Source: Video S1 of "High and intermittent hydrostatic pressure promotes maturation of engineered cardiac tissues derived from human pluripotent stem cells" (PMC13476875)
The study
The authors build engineered cardiac tissues (ECTs) from human induced pluripotent stem cell-derived cardiomyocytes, endothelial cells and mural cells, mixed with collagen I and Matrigel and cast in PDMS molds. They test whether hydrostatic pressure applied in a sealed chamber affects the tissues, and when such training should start.

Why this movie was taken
It is a microscopic observation of an ECT 7 days after formation, made while choosing how long to culture tissues before pressure training (1, 2 or 3 weeks were considered). It appears to be ordinary transmitted-light colour video of one field; no fluorescent marker is mentioned, so colours and brightness do not report a molecule. No label, clock or scale bar is visible in the two frames checked. The cell line, exact cell mix, frame interval, scale and whether the tissue was electrically paced are not stated for this movie; no pressure training is mentioned for it.

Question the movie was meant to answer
What does the tissue do after one week of culture; does it move, and if so, how do its different parts move relative to each other and over time?

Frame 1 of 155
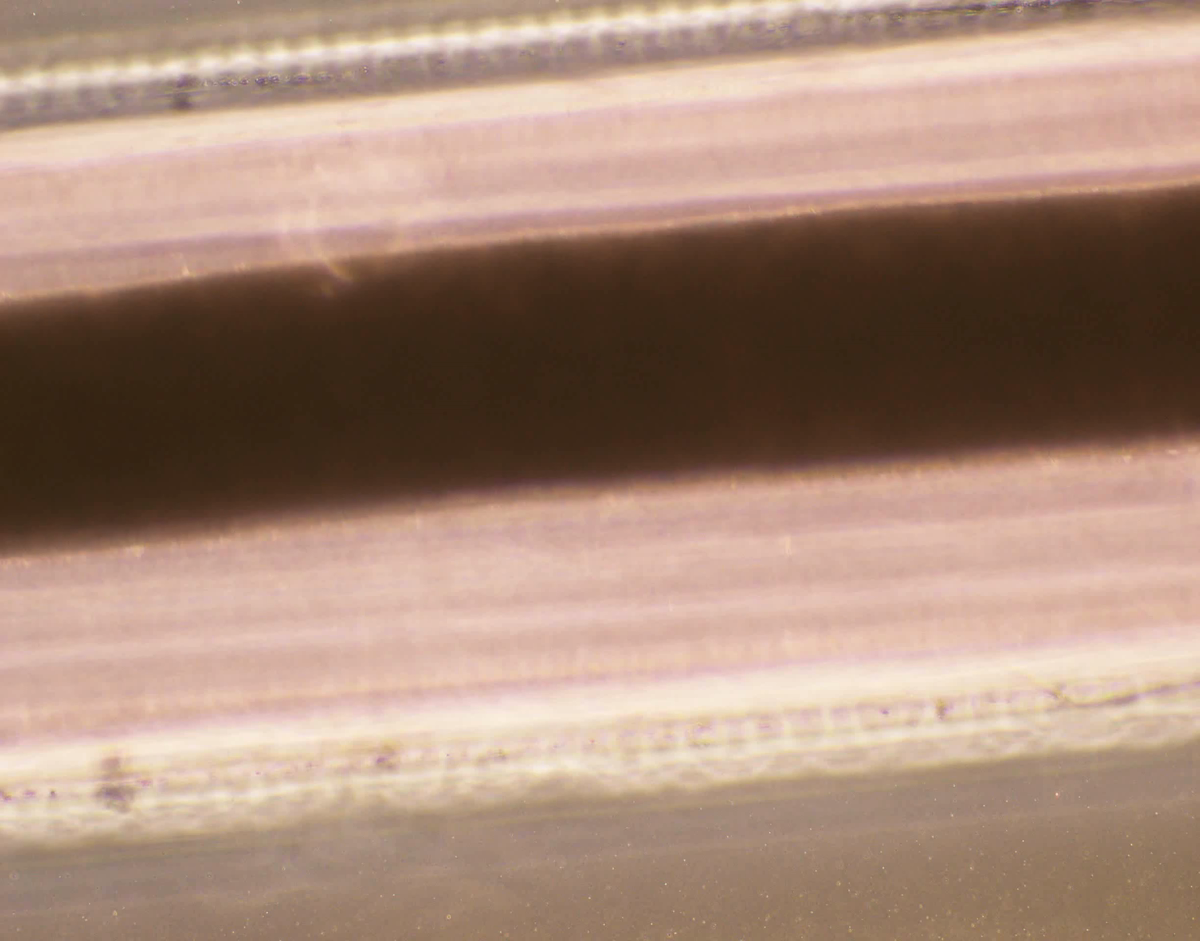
The engineered cardiac tissue has become a dense, continuous cord after a week of culture. It began as human iPSC-derived cardiomyocytes, endothelial cells and mural cells suspended in collagen I and Matrigel. In gels of this kind, stromal cells, probably including the mural cells here, pull on collagen fibres and squeeze out fluid, and a mold that holds the ends directs that shrinkage into width. The cord fits this history: it is opaque to transmitted light, nearly uniform in width and smooth-edged, and it lies free of what are probably the PDMS walls, with clear space on both flanks. Its opacity reflects thickness and packed cells and matrix, so cell alignment, sarcomeres and vessels cannot be judged.

Cardiomyocytes in such tissues usually fire spontaneously. Calcium entering with each action potential triggers release from the sarcoplasmic reticulum, myosin pulls on actin, and gap junctions pass excitation to neighbours. Well-coupled cells should shorten the cord almost together, while poorly coupled regions would twitch at separate times. The movie tests which occurs here, before any pressure training.

A single frame cannot show whether the tissue is resting or contracting. The margins and the few bright specks along them are the best landmarks for movement, because the opaque core offers little texture to follow.

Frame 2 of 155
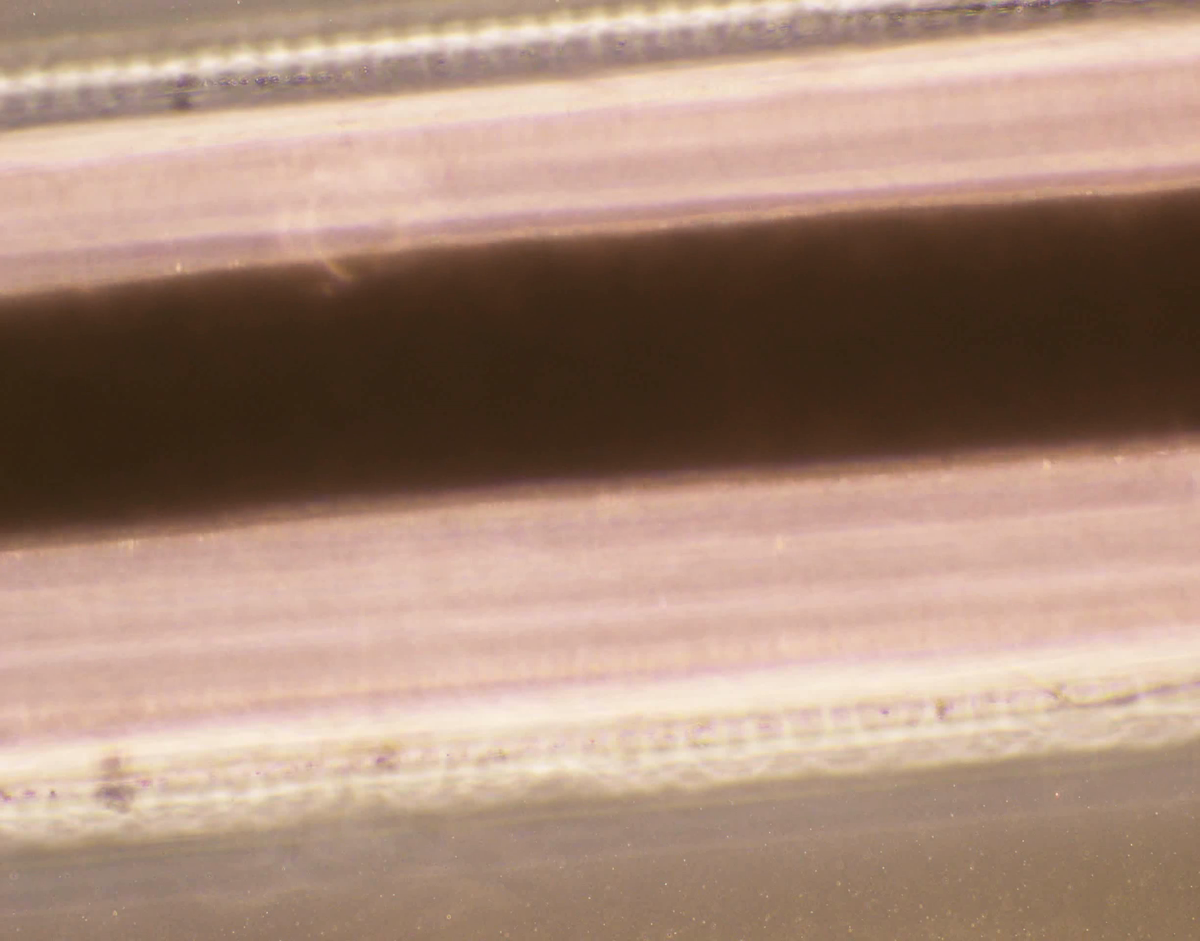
The tissue moves within a single frame step, probably because its cardiomyocytes are contracting or relaxing. Specks on both margins of the left stretch of the cord slide a short way along its axis toward the left, and the cord there also swings toward the upper wall. The mold walls and their marks stay still, so this is not stage drift.

The sideways shift fades toward the right, so the cord tilts slightly instead of moving as one rigid piece. Unequal active force, stiffness or attachment along the cord could produce that tilt, and one step cannot separate them. The opaque core also draws back from the lower left rim more than the specks there move, which suggests a slight roll or change in height, so it is not firm evidence of narrowing.

Slow gel compaction would not shift the tissue this abruptly, but fluid motion remains possible until the movement reverses and repeats.

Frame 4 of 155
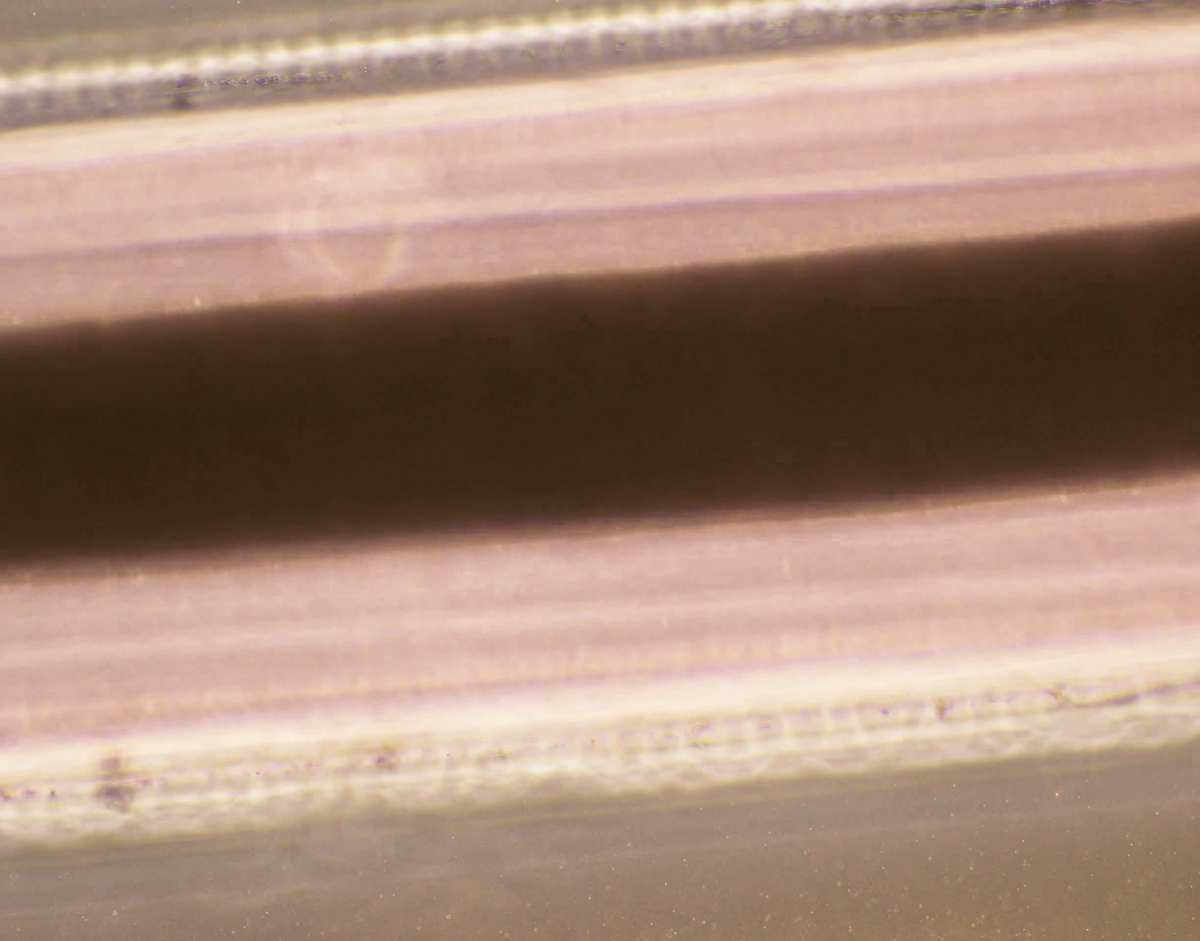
The tissue now swings the other way, as expected if its cardiomyocytes have passed from one phase of a beat to the other, though which phase is contraction is still unclear. Specks on its margins reverse their earlier leftward slide and travel right, while the whole visible stretch moves toward the lower wall by a similar amount in each of two steps.

Both margins shift together and the cord keeps about the same width, so this is mostly bodily displacement, not local thickening. Myosin-driven shortening or its release elsewhere along the cord could produce it: a slack cord held at its ends straightens under tension and bows when tension falls. The right stretch now moves nearly as far as the left, so the earlier unevenness was not a fixed anchor there.

Specks in the gap below also move this way, but less, probably carried by medium or a thin gel the cord displaces. The reversal favours beating; repetition must still exclude flow pushing the cord.

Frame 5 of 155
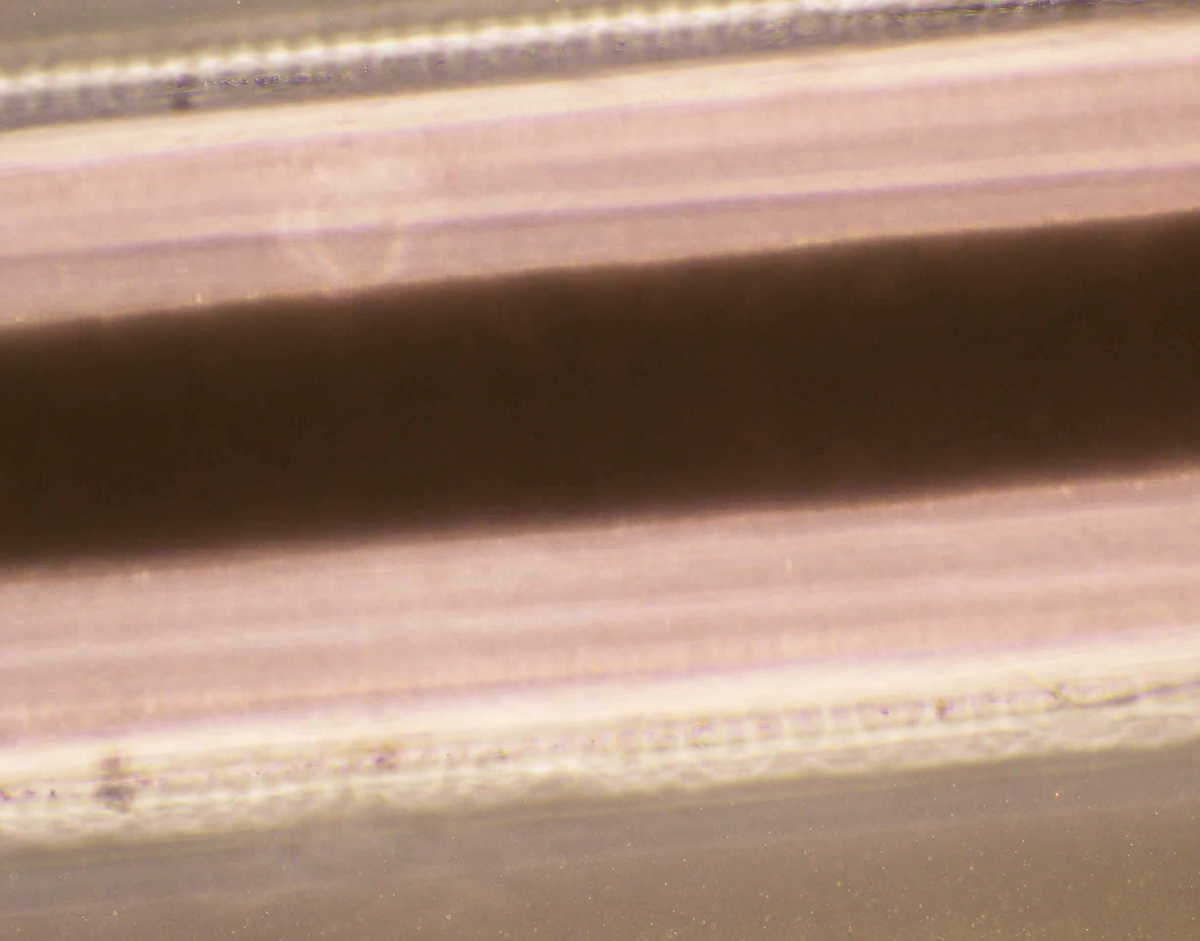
The cord turns back toward the upper wall while the specks on both its margins keep sliding right. The two components of its motion therefore no longer reverse together, and the tissue traces a path that is not a simple back-and-forth line. The sideways shift is larger in the right stretch than at the far left, and both margins rise together there, so this is again mostly displacement with a slight tilt.

Cardiomyocytes contracting or relaxing at slightly different times along the cord could produce this offset, with pull from one side setting the axial slide and changing tension or bowing setting the swing. A synchronous beat could do the same if the cord is unevenly stiff or attached, or recoils elastically.

This second sideways reversal makes steady flow unlikely, although oscillating fluid remains possible. Gap specks shift less than the nearby margin, which fits the cord leading the motion. Contraction still cannot be assigned to either direction.

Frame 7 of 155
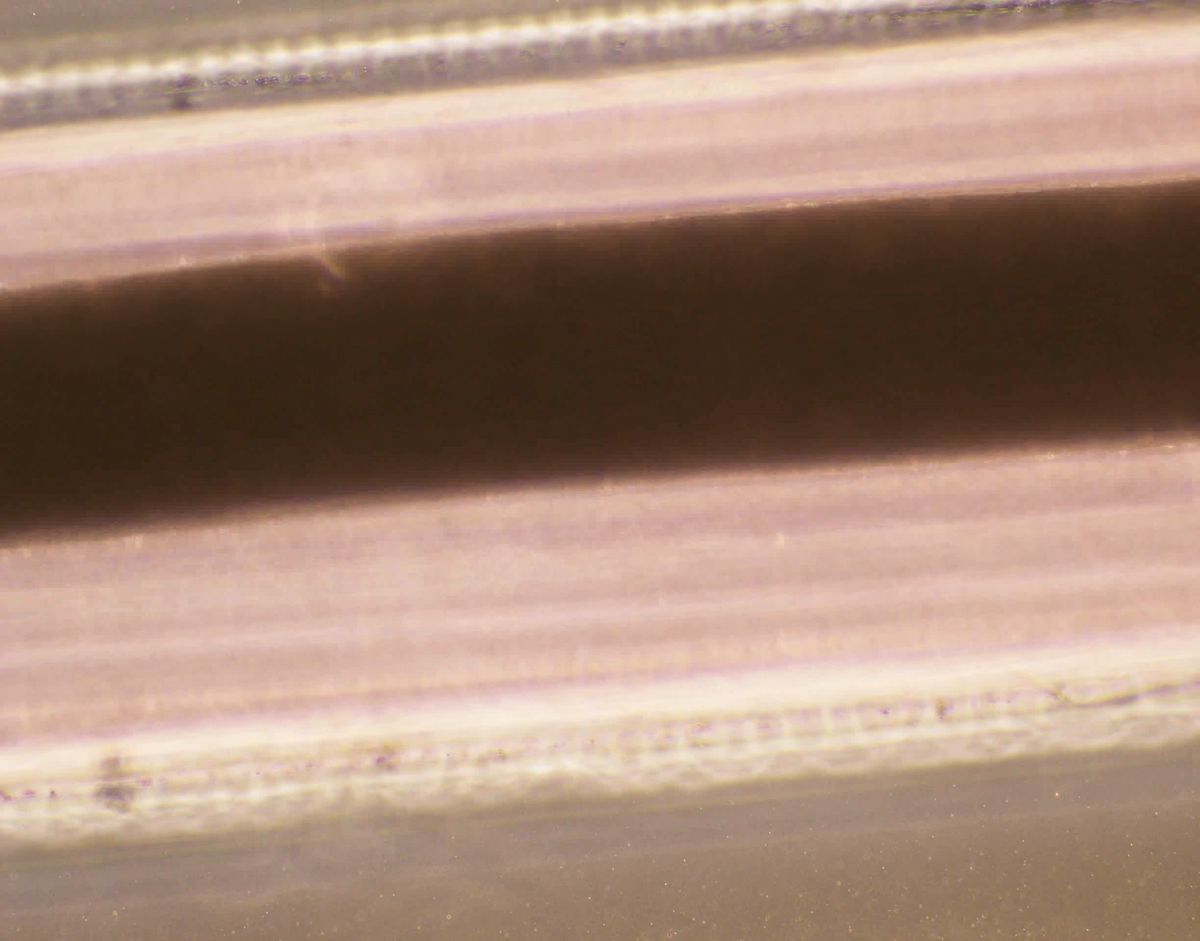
The tissue returns to the combined leftward and upper-wall motion of the first step, as expected if its cardiomyocytes are repeating a beat. Both margins move toward the upper wall throughout. The axial slide is uneven across the cord: specks on the upper margin already travel left in the first step, while those on the lower left margin barely move until the second. Opposite margins of a beam slide by different amounts when it bends or tilts, so part of the axial motion is probably bending. The slide still turned back later than the sideways swing, and the path looks more like a loop than a line.

The right stretch moved farther in the previous step and now slows, while the left keeps moving and partly catches up. A brief conduction delay could cause that lag, but so could uneven stiffness, attachment or passive recoil in a cord excited all at once.

Cord width hardly changes, and a finely specked rim sharpens on the upper right margin, perhaps from slight rolling or a height change. Gap specks again follow less than the margins. The returning phase strengthens the case for beating, but regular rhythm still needs further cycles.

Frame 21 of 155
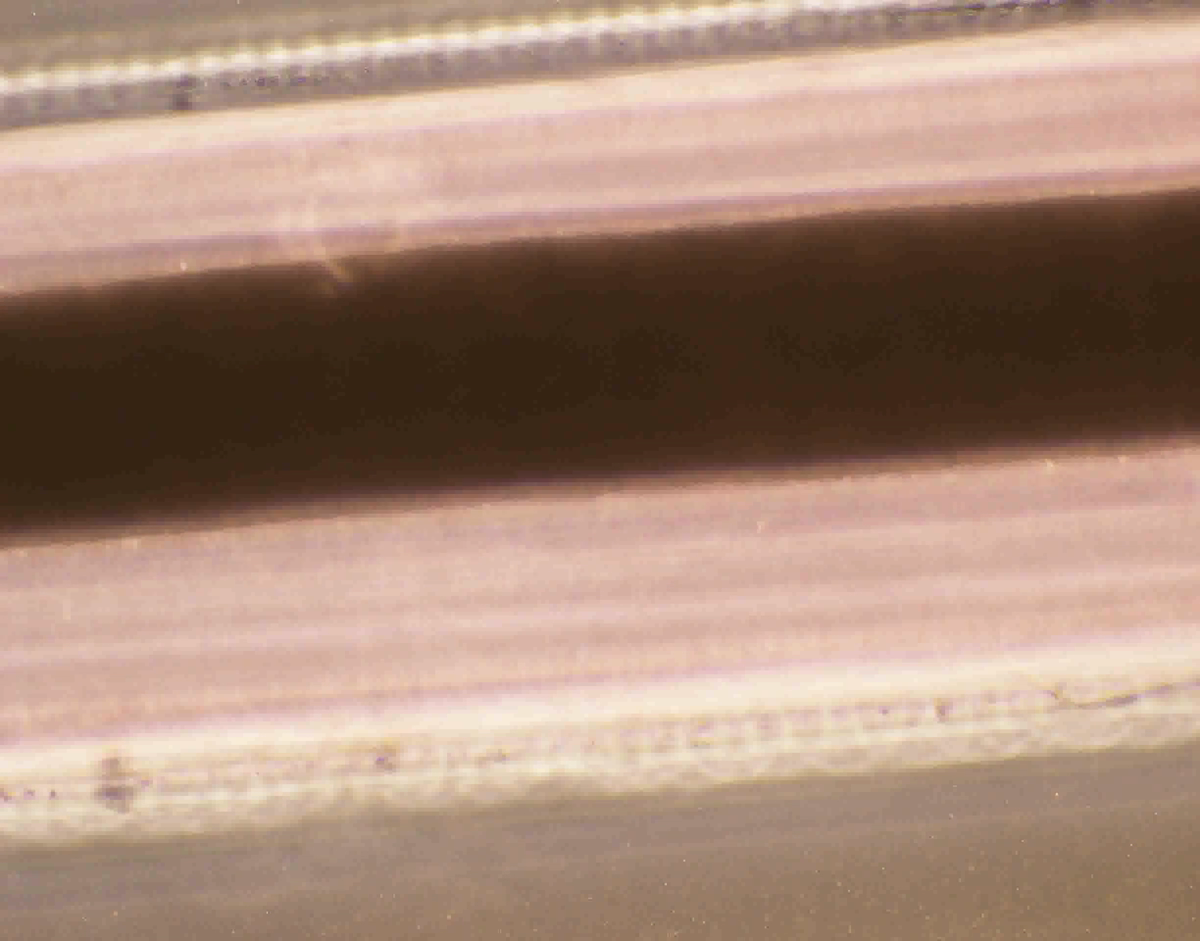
The cord keeps beating with an unchanged pattern, as expected if its cardiomyocytes fire regularly and remain mechanically coupled. One full swing takes about six frames, matching the earlier cycle, and its peak toward the upper wall returns nearly to its earlier position. Width also stays constant through the swing, so there is no visible drift, loss of amplitude or further compaction.

The cord descends and rises over similar numbers of frames, slowing at each turn without a clear rest. Relaxation may fill the time until the next beat, but this sparse sampling could hide a short pause, and the symmetry still does not reveal which phase is contraction.

Left and right stretches reverse within the same frame step, which weakens the case for a large conduction delay, though passive coupling could also unite them. A gap speck moves less and turns slightly later than the margin, supporting a cord that drives its surroundings. Regularity alone cannot separate spontaneous from paced beating.

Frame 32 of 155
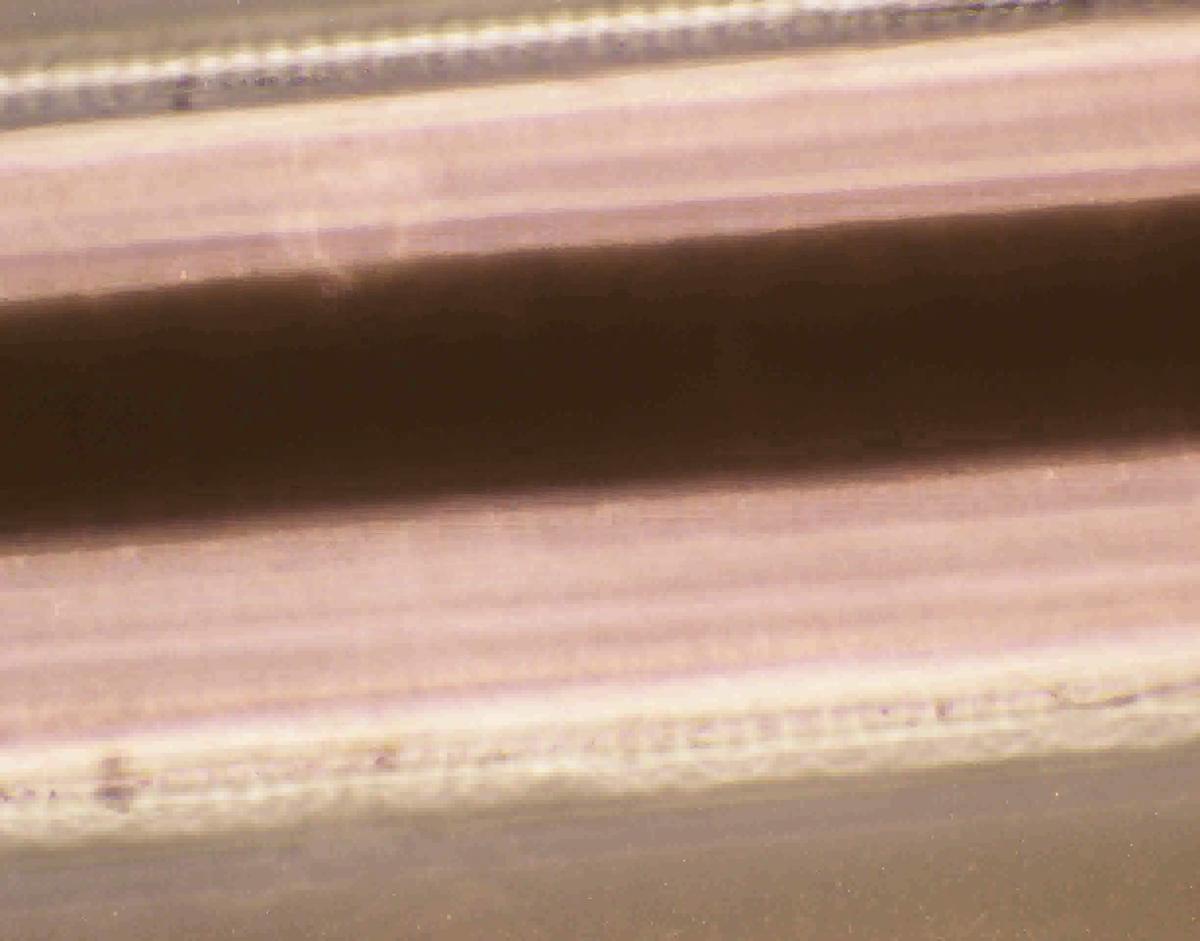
The cord keeps beating coherently, as expected if its cardiomyocytes remain coupled and excitable. Its extreme position toward the upper wall recurs almost unchanged, both margins travel together, and width stays nearly constant, so no progressive stretch, fatigue or compaction is visible.

The cord seems to hurry in this swing: after descending over two steps and barely moving for one, it crosses almost its whole path to the upper side in a single step, then holds briefly and begins descending again. Earlier rises took about three steps. A similar jump came eight frames before, but in the downward direction, and each fits one missing video frame better than a sudden change in muscle speed. The quick upward stroke is therefore no sign of calcium-triggered shortening.

The missing frame also makes this cycle look like five frames against six earlier, so the beating rate has probably not changed. Which direction is contraction remains open, and nothing here separates spontaneous from paced excitation.

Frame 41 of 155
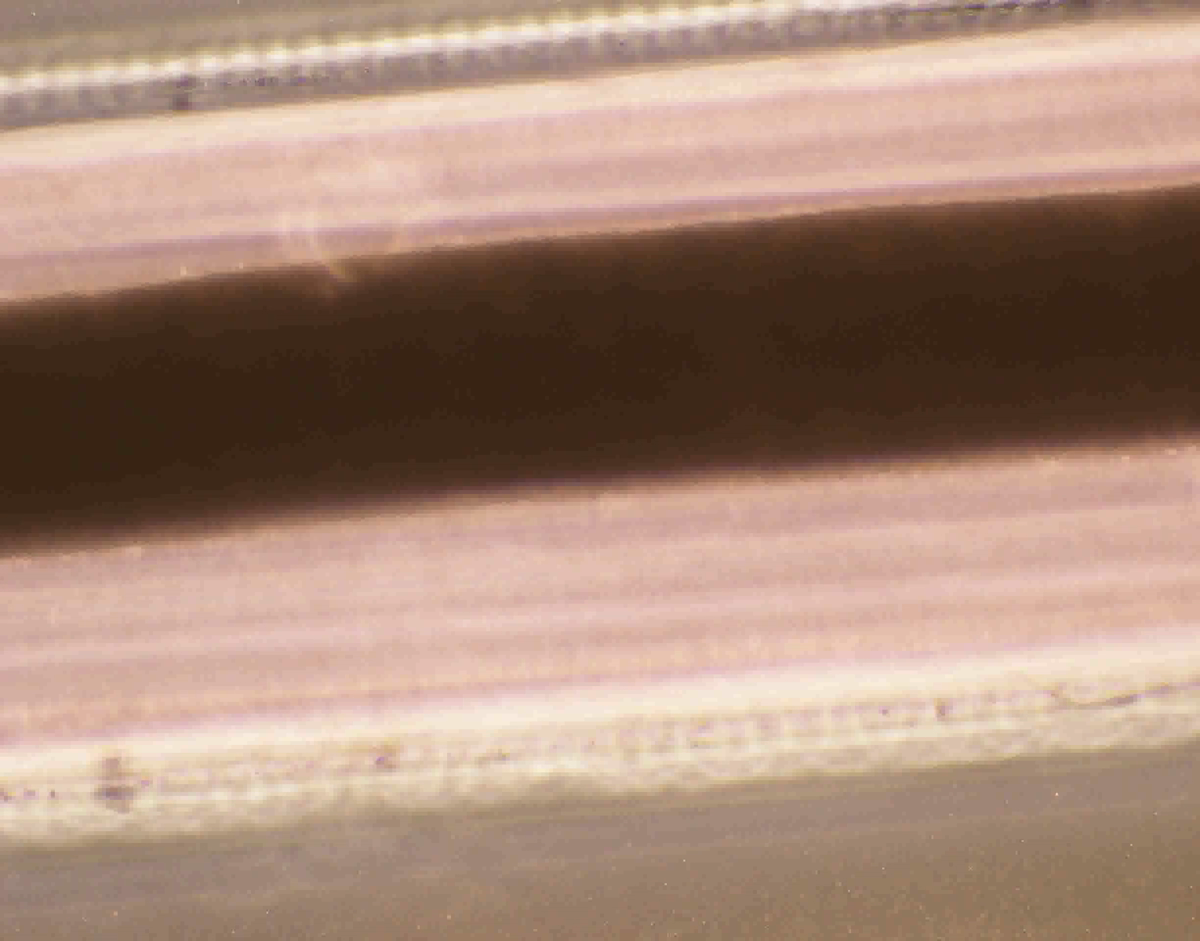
The cardiomyocytes keep driving a regular, coherent beat, and the cord's shape offers a hint about which phase is contraction. As the cord rises toward the upper wall its upper margin arches slightly, by about 3 percent of the cord's width; when low it lies almost straight. A slack cord tightened by myosin would straighten in this way, so the low position is perhaps the contracted one. Active bending, or a roll of the cord, could produce the same change. The large downward step just after the upper turn comes eight frames after the last jump and probably again hides a missing frame, so its speed says nothing about contraction.

The right stretch starts rising sooner and levels off sooner than the left, as in an early beat, while both cover a similar share of their path in the large drop. A small delay could be hidden in that step. Uneven stiffness or attachment, or a slight difference in timing along the cord, could explain the lead. The cycle again takes about five frames, and swing and width show no clear decline, so there is no sign of fatigue.

